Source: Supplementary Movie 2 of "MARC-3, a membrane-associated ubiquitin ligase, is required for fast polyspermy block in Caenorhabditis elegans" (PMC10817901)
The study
The authors remove or alter MARC-3, a protein of the oocyte plasma membrane and cortical puncta, and test what it does in oocytes, at fertilization and in early embryos.

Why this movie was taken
It is part of live imaging of fertilization inside mutant worms. It shows the gonad of one living adult marc-3(tm1626) deletion-mutant hermaphrodite, immobilized with levamisole on an agarose pad at 20 °C, on a spinning-disc confocal. Green is GFP::PH(PLCδ1), made in the germline, marking the oocyte-derived plasma membrane. Magenta is HSP-6::mCherry, made under a sperm-specific promoter, marking sperm mitochondria. In this gonad, oocytes are fertilized in the spermatheca, which holds sperm and leads to the uterus. Single panel. Images are stated to be every 1.5 s; many file frames repeat. The printed clock, taken to be seconds, runs from 0.0 to 720.0. The scale bar is unlabelled; it is 50 µm in the related figure, probably the same here.

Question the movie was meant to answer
How many sperm enter an oocyte in this mutant, and when?

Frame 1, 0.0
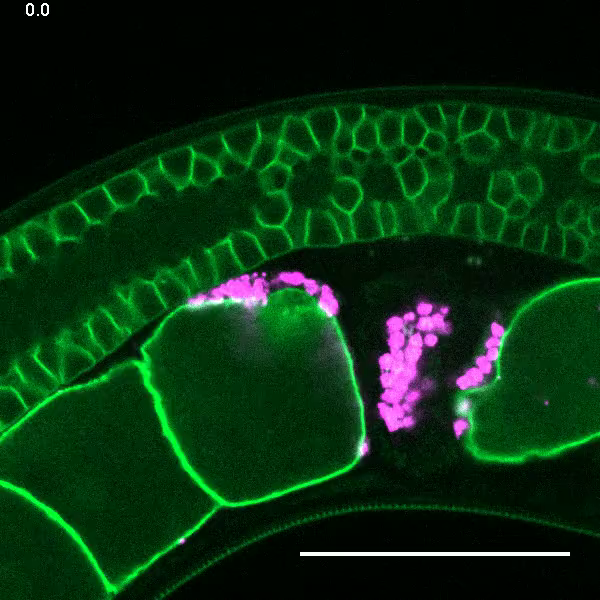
This hermaphrodite's gonad is an assembly line for eggs. Small germ cells, outlined by GFP::PH, surround the shared cytoplasmic core of the upper arm. Below, enlarged oocytes queue in single file toward the spermatheca. In C. elegans generally, sperm signals trigger oocyte maturation, sheath contractions drive ovulation, and the spermatheca dilates to receive the oocyte. Normally one sperm fuses, after which further entry is blocked and the egg passes to the uterus. Here MARC-3 is absent, so the test is whether the egg still stops at one. HSP-6::mCherry can report entry because sperm mitochondria are carried into the egg, appearing as spots inside the GFP::PH boundary.

The most proximal oocyte is at or near ovulation but shows no clear sperm entry in this plane. It is still broad-sided and pressed against its neighbour, while sperm crowd its upper surface and one sits at its lower corner. Where they touch the membrane, the two signals overlap, which shows proximity, not fusion. The diffuse GFP::PH dome between sperm is probably membrane cut obliquely, and the haze beneath is probably out-of-focus sperm. More sperm wait in the spermatheca. Beyond it lies an older egg, probably fertilized, with sperm at its near end and a few faint internal mCherry spots.

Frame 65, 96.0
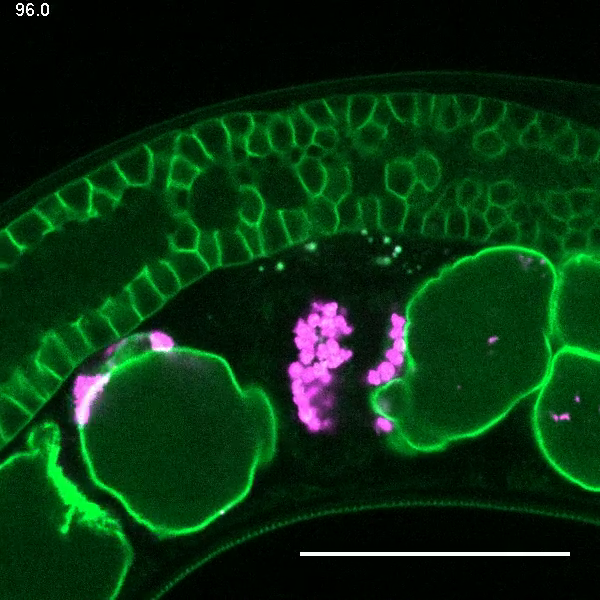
The proximal oocyte is rounding up and leaving the queue, as expected late in maturation when its cortex reorganizes. It rounds first, then peels from its neighbour between about 31 and 48 s. By 96 s its spermatheca-facing side bears a lobe behind a slight neck. This is probably the leading end being squeezed into the opening distal valve by sheath contraction, though a cortical bleb is possible. The oocyte has barely advanced relative to the sperm mass, since much of the apparent displacement is shared by the tissue. The next oocyte's freed face stays bright and folded inward, probably slack membrane after contact was lost.

Sperm still ride on the upper surface, but no discrete HSP-6::mCherry spot lies inside, so no entry is evident in this plane. The oocyte membrane now runs beneath the GFP::PH dome, so that dome is probably a separate membranous body, not obliquely cut oocyte surface. Two older eggs contain scattered mCherry clusters, supporting earlier fertilization, but clusters cannot be equated with sperm number.

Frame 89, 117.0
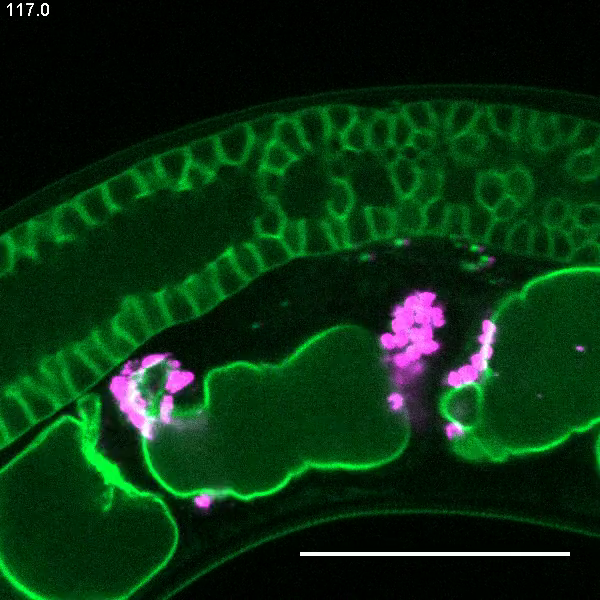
Ovulation is now clearly under way: the lobe seen at 96 s was the oocyte's leading end, not a passing bleb. It advances fastest between 102 and 108 s, when its front meets the waiting sperm. The oocyte stretches into a waisted shape while its rear stays behind, as expected if sheath contraction pushes soft cytoplasm through a narrow spermathecal opening, though neither muscle nor valve is labelled. The later displacement at 117 s is mostly shared by the gonad.

This contact is the first clear opportunity for fertilization, and two sperm are placed to use it. At 108 s the authors' arrows mark a small HSP-6::mCherry body under the sperm clump and a larger one below it, both against the front. From 109.5 to 117 s each sits at the edge of the cytoplasm with no GFP::PH line between. In C. elegans generally, a gap opens in the oocyte membrane marker where a sperm fuses (PMC11288632), so fusion may be starting here. The rim is faint over much of the front, however, so tilted membrane could also explain the gap, and entry is not yet proven.

Other sperm stay outside the trailing end, around the membranous body, and one lies beneath; touching the oocyte is not by itself evidence of entry.

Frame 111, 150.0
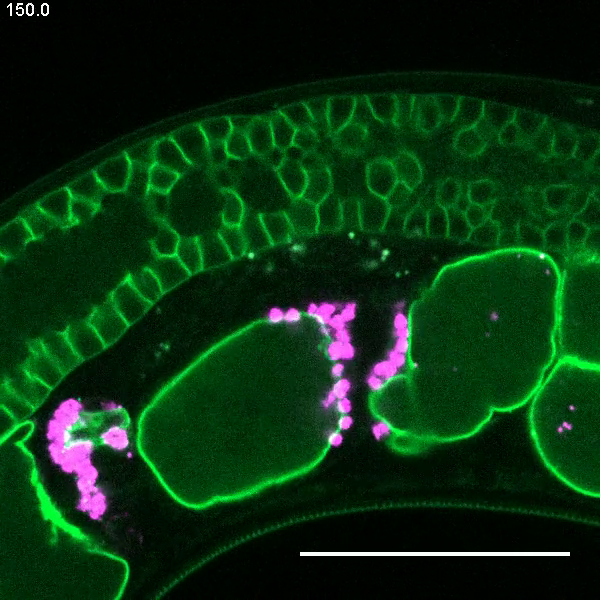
The oocyte completes its passage through the constriction, probably the distal spermathecal valve. The waist sweeps toward its trailing end from 117 to 127.5 s, and the last narrow corner pulls free between about 133 and 144 s, leaving a smooth ovoid. Sperm above and below that end close into a column behind it. The membranous body stays behind with them, supporting its separateness from the oocyte.

At the front, both sperm marked at 108 s probably enter. GFP::PH reappears on their outer side from about 120 s. By 127.5–133.5 s the upper HSP-6::mCherry body lies as faint grains about 2 µm inside a continuous rim, then fades by 138 s, probably leaving focus. The lower body, roughly 9–10 µm away, loosens into separate grains by 126 s; by 136–138 s the rim has closed outside it, and it stays just inside to 150 s. Membrane resealing behind paternal mitochondria is how fertilization looks in other C. elegans zygotes, where the gap closes within about 85 s (PMC11288632). Entry at two separate sites argues against one sperm's mitochondria splitting, although sperm DNA is unlabelled and only one plane is seen.

Meanwhile, the advancing front flattens the other waiting sperm into a thin layer, probably against the spermathecal wall. They stay compact and outside the rim. The later backward displacement is mostly shared by the gonad; it also exposes a uterine egg with internal mCherry spots.

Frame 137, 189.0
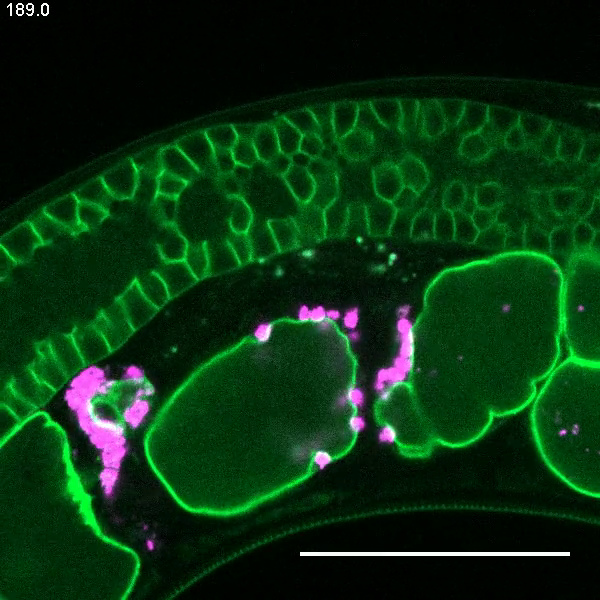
The ovulated oocyte, probably already entered at two sites, stays in sustained contact with many more sperm. As its front rounds out, the crowd there thins from a thick clump to scattered single sperm. Two HSP-6::mCherry bodies move a few micrometres rearward, one along the upper shoulder and one around the lower corner, either pushed aside by the swelling front or crawling. By 169.5 s, both sit in dents of the GFP::PH boundary, which persist to 189 s. These bodies still lie at the rim and stay compact, so the dents show firm contact in a soft membrane rather than further fusion.

The lower of the two entered bodies remains in view. From 165 s it is a fainter patch roughly 1.5–2 µm inside a continuous GFP::PH rim, beside a bright sperm outside, which supports internal mitochondria over a rim contact. The upper one is not resolved. Diffuse mCherry grows just inside the upper front and lower corner; it could be that group out of focus or sperm displaced over the curved surface.

Behind the egg, the retained membranous body looks increasingly like a ring with a hollow centre, perhaps a vesicle or fragment held among sperm. The rest of the rearward displacement is shared by the tissue.

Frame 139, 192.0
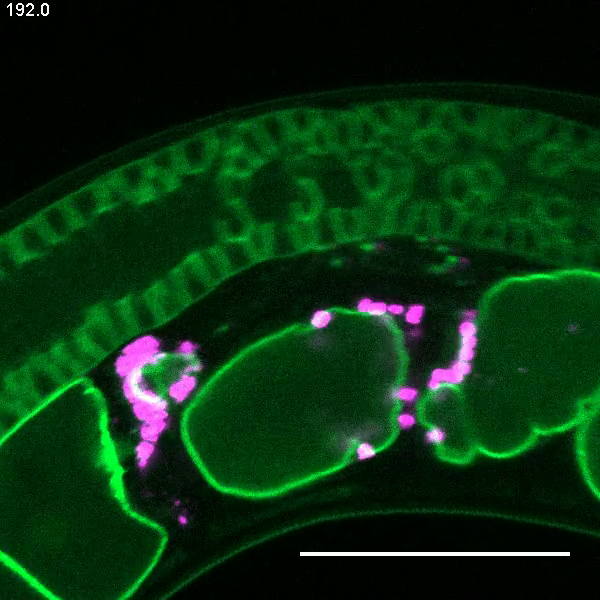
The worm or its gonad slides roughly 10 µm along the body axis in 3 s, and the egg shows no further progress in fertilization. Germline, egg, sperm and uterine eggs all shift the same way, and the germ-cell membranes and the cuticle ridges smear together. The likely source is residual body movement despite levamisole, rather than spermathecal contraction pushing the egg toward the uterus. The egg keeps its shape, and the gaps around it change little.

The two HSP-6::mCherry bodies stay with their dents through this displacement. That fits adhesion, but because the surrounding tissue carries them along too, it is a weak test and does not show fusion. The two sperm at the front also stay in place, and the internal body beside them cannot be separated from the rim while the tissue moves.

Small tissue granules that carried both signals now split into offset pairs, suggesting the channels were taken one after the other. Overlap at the rim, or the apparent filling of the membranous ring, is therefore unreliable during this movement.

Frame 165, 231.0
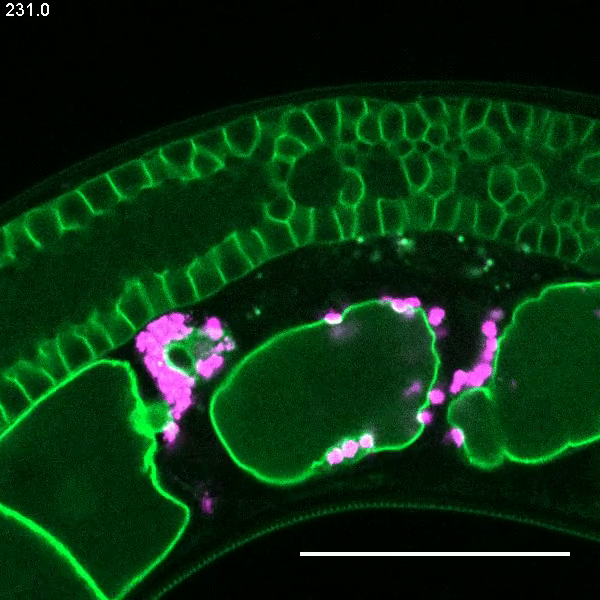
The egg is gathering several sperm into pockets of its own membrane, the situation in which a block to extra entry is tested. At its lower corner, one HSP-6::mCherry body becomes two by about 211 s and three by 225 s, replacing the haze beside it. This supports out-of-focus sperm as that haze's source; they probably crawled or were shifted into plane. GFP::PH borders their inner side, so they look cradled rather than clearly inside. The upper-shoulder sperm also still has membrane beneath it.

The lower set of entered mitochondria moves deeper into the cytoplasm. Near the two front sperm, the HSP-6::mCherry patch that lay close under the rim separates from it from about 198 s and lies about 4 µm inside by 210 s, with uninterrupted GFP::PH between it and the sperm outside. Its inward shift alone fits transport or cytoplasmic flow, which cannot be distinguished here. The upper set is still not resolved, only haze.

The next oocyte meanwhile bulges a rounded, GFP::PH-rich lobe about 6 µm wide toward the sperm column, probably a bleb of slack membrane. The gonad is steady again, and the retained body's hollow centre is now clear, favouring a vesicle.

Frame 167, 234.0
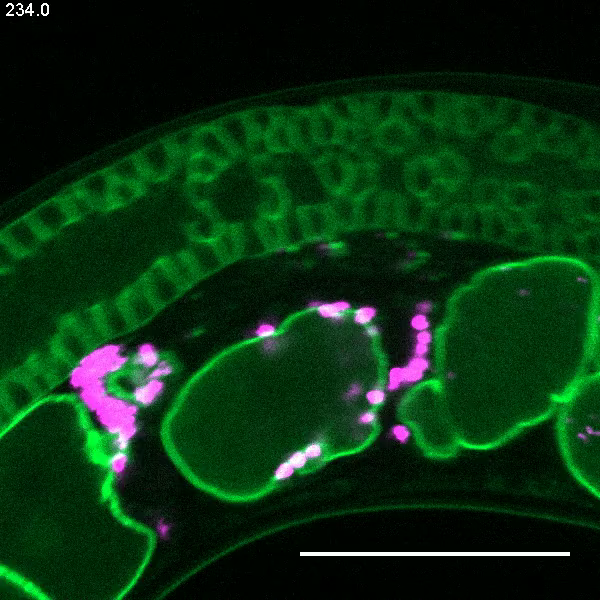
The worm or gonad slides again within 3 s, with no additional sperm entry shown. The tissue moves as if along an arc: the distal germline shifts about 15 µm, the egg about 10 µm, while the oocyte side dips and the uterine side rises. Residual body bending or sliding explains this better than spermathecal contraction, because the egg gains little ground relative to its neighbours and keeps its ovoid shape. The motion also brings a further uterine egg with internal HSP-6::mCherry spots into view.

The two front sperm now appear inside the GFP::PH boundary, but this is not convincing internalization: sperm elsewhere shift the same way relative to membrane, including one that now appears detached from the older egg's lobe. Sequential channel capture during motion explains both. The lower trio and upper-shoulder sperm remain with the egg, as expected if adherent. The patch of sperm mitochondria already inside the front travels with the egg.

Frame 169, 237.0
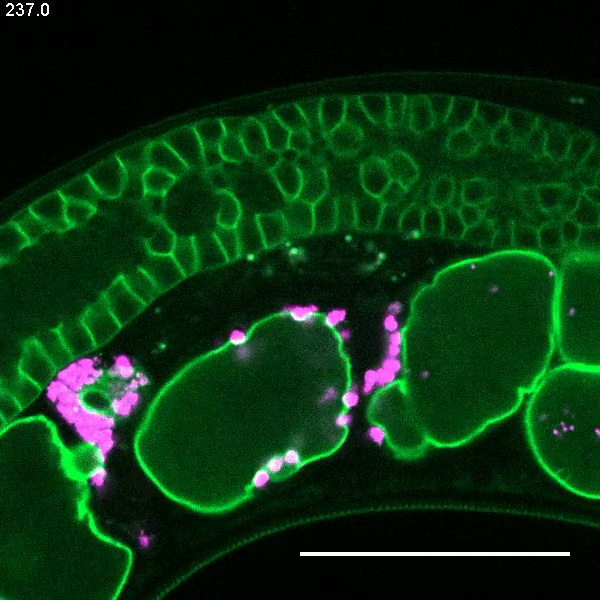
The slide along the body axis continues and brakes: the egg is carried 3–4 µm in the first 1.5 s and under 2 µm in the next, keeping its shape and place among its neighbours. This again fits residual body movement rather than spermathecal expulsion.

As motion slows, the two front sperm return to the GFP::PH rim, and the sperm that seemed detached from the older egg's lobe touches it again. Their apparent shifts at 234 s were therefore not entry or detachment. The fainter HSP-6::mCherry patch stays about 4 µm inside the front boundary, so channel offset does not explain it; it is the same internal group followed since the front met the sperm.

The lower trio resolves into separate bodies, with diffuse GFP::PH also on their outer side. Membrane may be wrapping them, or it is cut obliquely; fusion is still unproven for these. The next oocyte's lobe now shows a rounded, bleb-like outline with a sperm against it.

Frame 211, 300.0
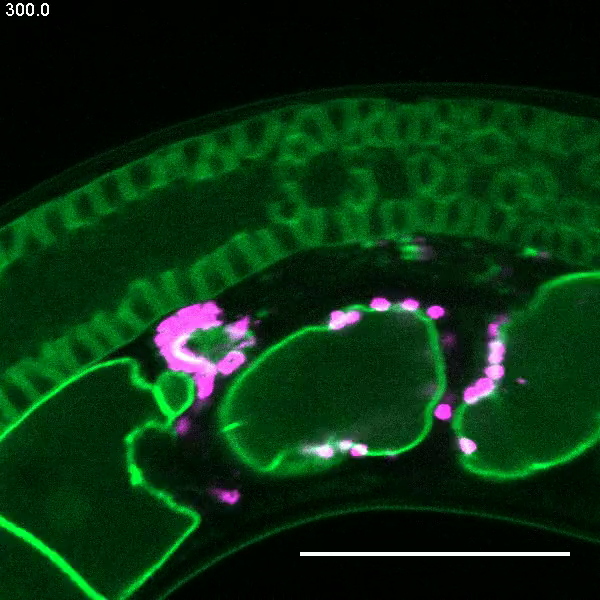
The next oocyte is probably pinching off its slack membrane as a bleb, while the ovulated egg's surface begins to fold. The oocyte's lobe rounds up by 258 s and narrows to a teardrop with a thin stalk by 268.5 s. By 300 s GFP::PH encloses it, though it still touches the oocyte, so separation is unproven. The hollow body among the sperm may be an earlier product of such shedding.

From about 268.5 s, two GFP::PH lines project inward from the egg's trailing end, deepen by 289.5 s and persist. They could reflect buckling under spermathecal squeeze or early cortical contraction, and are not evidence of sperm entry.

Haze under the upper shoulder gives way to a sharp sperm at the rim by about 282 s, favouring out-of-plane sperm over released mitochondria there. The internal patch near the front stays in view throughout, dimming toward 300 s as it probably leaves focus. The lower sperm look more internal, but tilted membrane lies beneath them, and another tissue slide by 300 s again makes signal overlap unreliable. No additional entry is shown.

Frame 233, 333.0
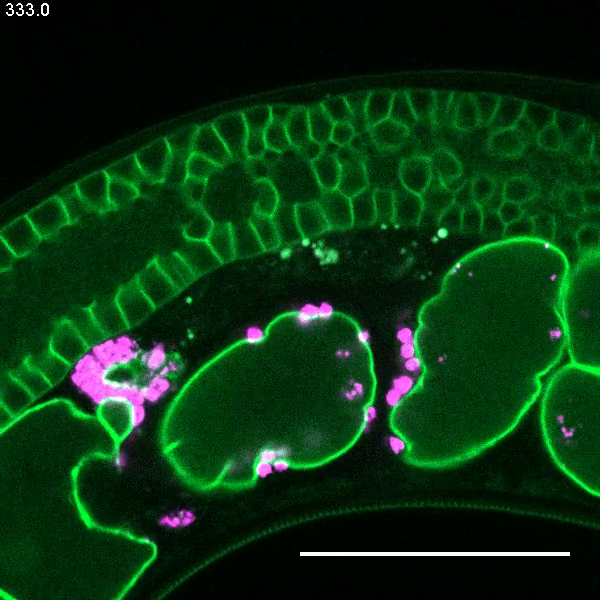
The ovulated egg now shows both sets of sperm mitochondria in focus together: two grainy groups of HSP-6::mCherry spots lie about 4–5 µm inside the GFP::PH boundary near the leading end. Haze there at 306–310.5 s resolves by about 322.5 s into separate upper and lower groups, which travel with the egg when the tissue slides again by 333 s. The lower group is the patch followed continuously since the rim closed outside it. The upper lies on the same side as the body that passed inside near 130 s and then left focus, so it is probably that sperm's mitochondria returning to plane, although it was not tracked in between.

Two separate entry sites at the time of contact favour two sperm over one sperm's mitochondria dispersing.

Contrary to the 300 s impression, the sharp lower sperm now lie outside the egg, in a membrane notch, so prolonged contact has not meant entry.

The next oocyte's bleb stays joined by its tapered stalk, so shedding is incomplete; the egg's trailing folds persist.

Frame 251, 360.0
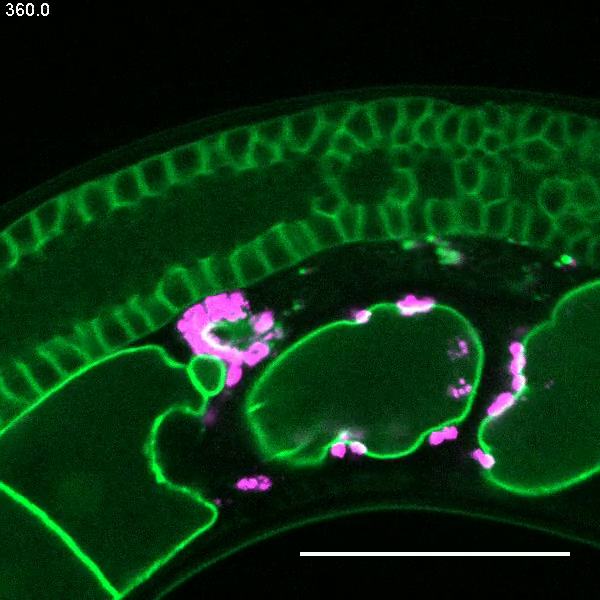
The ovulated egg now carries two internal groups of sperm mitochondria of similar size, strengthening the case that two sperm entered. The upper HSP-6::mCherry group grows from a couple of specks at 333 s to a grainy cluster by 360 s. Both clusters lie about 4 µm inside the leading edge and about 7–8 µm apart. The upper group probably came further into focus, so its growth does not mark a new entry. The matching sizes fit one sperm's mitochondria at each of the two early entry sites.

Near the front, a second sperm appears beside the one at the lower corner before the tissue slides; both now sit outside in a shallow dent. The upper-front rim sperm disappears by 360 s, during that slide, probably leaving the plane rather than entering.

The gonad is nearly still until 351 s, then slides along the body axis, the distal germline moving farthest (over 20 µm). The egg tilts with it, keeping its trailing folds and the lower notch sperm. The next oocyte's bleb is rounder but still tethered.

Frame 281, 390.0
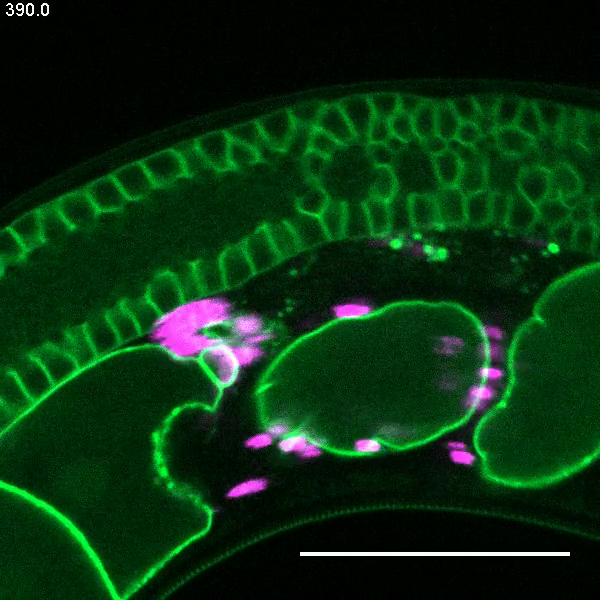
The evidence for two sperm entering this egg becomes stronger: both internal groups of HSP-6::mCherry spots resolve into loose rings about 3 µm across, and the authors' arrows mark them at 379.5 s. The groups stay about 7 µm apart until the next slide. In C. elegans generally, paternal mitochondria form a tight cloud around the sperm DNA during meiosis (PMC11288632), so each hollow centre could hold a sperm nucleus. That makes one sperm's mitochondria splitting into two groups less likely, though DNA is unlabelled.

Other sperm keep exchanging places at the egg's surface. The lower-front pair seems to cross the membrane from 367.5 to 382.5 s, but it blurs rather than dispersing into grains, so it probably moved out of plane over the curved egg. New sperm sharpen at the lower rim and trailing corner.

At 390 s another tissue slide streaks the mCherry signal, so the uterine egg's sperm falsely overlap this egg's front rim. The next oocyte's bleb remains tethered.

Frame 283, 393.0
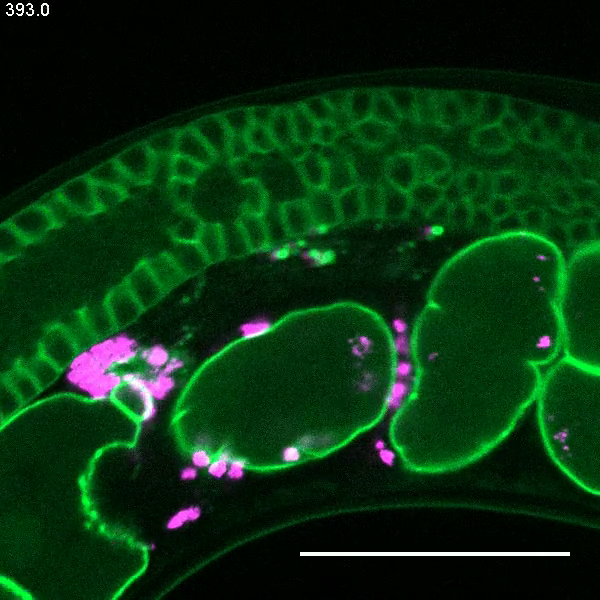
The gonad slides back toward the oocyte side, carrying the ovulated egg about 16–17 µm in 3 s, faster in the first half, with the distal germline again moving farthest (about 24 µm). The egg, sperm mass and neighbouring oocyte travel together, so this is residual body movement, not spermathecal expulsion.

The two internal groups of HSP-6::mCherry grains survive the move about 6–7 µm apart: the upper is again a loose ring, the lower fainter, probably less in focus. Their stable position relative to the egg keeps two-sperm entry the favoured reading. The sperm overlapping the front rim at 390 s now lie in the gap between this egg and its uterine neighbour, so they have not entered.

One compact sperm appears just inside the lower boundary, but it has not dispersed into grains and tilted membrane surrounds it; it probably sits in a dent. The neighbouring uterine egg, back in view, holds one compact spot and scattered specks, a reminder that cluster number need not equal sperm number. The next oocyte's bleb remains attached.

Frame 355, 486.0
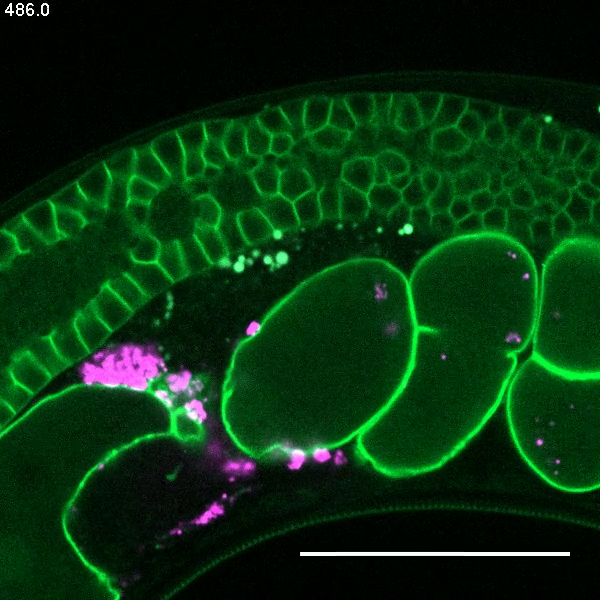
The egg is being pushed out of the spermatheca, probably into the uterus. Unlike the earlier slides, this is movement relative to its neighbours: it gains roughly 11 µm on the older egg and pulls away from the sperm mass. By 411 s its front touches the older egg and squeezes the intervening sperm to the edges. At 429 s its trailing end is pinched, with sperm in the dents, and by 447 s it is smooth and pressed broadly against the older egg. Spermathecal contraction driving it through the spermatheca–uterine valve best explains this sequence, though neither is labelled.

The upper internal group of HSP-6::mCherry stays visible through the squeeze. The lower one drops out of focus from about 423 s and returns as a fainter patch by 474 s, still about 7 µm away; the authors mark both at 483 s, further supporting two sperm in this egg. The sperm row at the lower boundary instead resolves into three compact bodies by 414 s, joins the row around the trailing corner, and lies outside the rim by about 429–432 s, so these were surface sperm.

The next oocyte's crinkled face smooths by 447 s, suggesting slack membrane was drawn taut, while its shrinking bleb stays attached.

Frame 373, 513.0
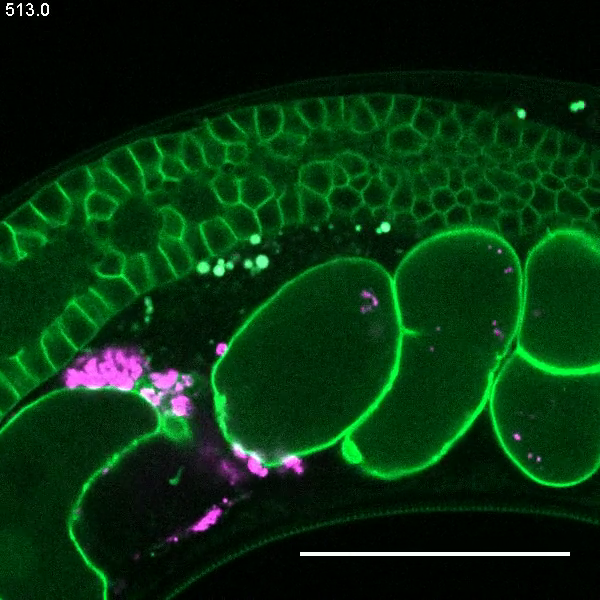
The spermathecal exit is probably sliding off the egg's trailing end, nearly completing its delivery to the uterus. The egg holds its place against the older egg while sperm on both flanks shift steadily about 4–5 µm rearward relative to it. The dent beside the upper sperm smooths and the narrowed region moves back with them. Such matched movement favours a closing valve combing sperm off the surface over independent crawling. These sperm stay compact and outside the GFP::PH boundary, so contact again does not become entry. The rest of the displacement is slow tissue drift.

Inside, the upper HSP-6::mCherry group opens into a horseshoe about 3 µm across, again suggesting mitochondria around an unlabelled sperm nucleus. The lower group nearly vanishes, probably by leaving focus, so two-sperm entry remains favoured.

A GFP::PH-rich body about 3–4 µm wide emerges at the older egg's lower trailing corner from about 495 s. It could be folded membrane or a polar body coming into plane; without a DNA marker, its identity is open.

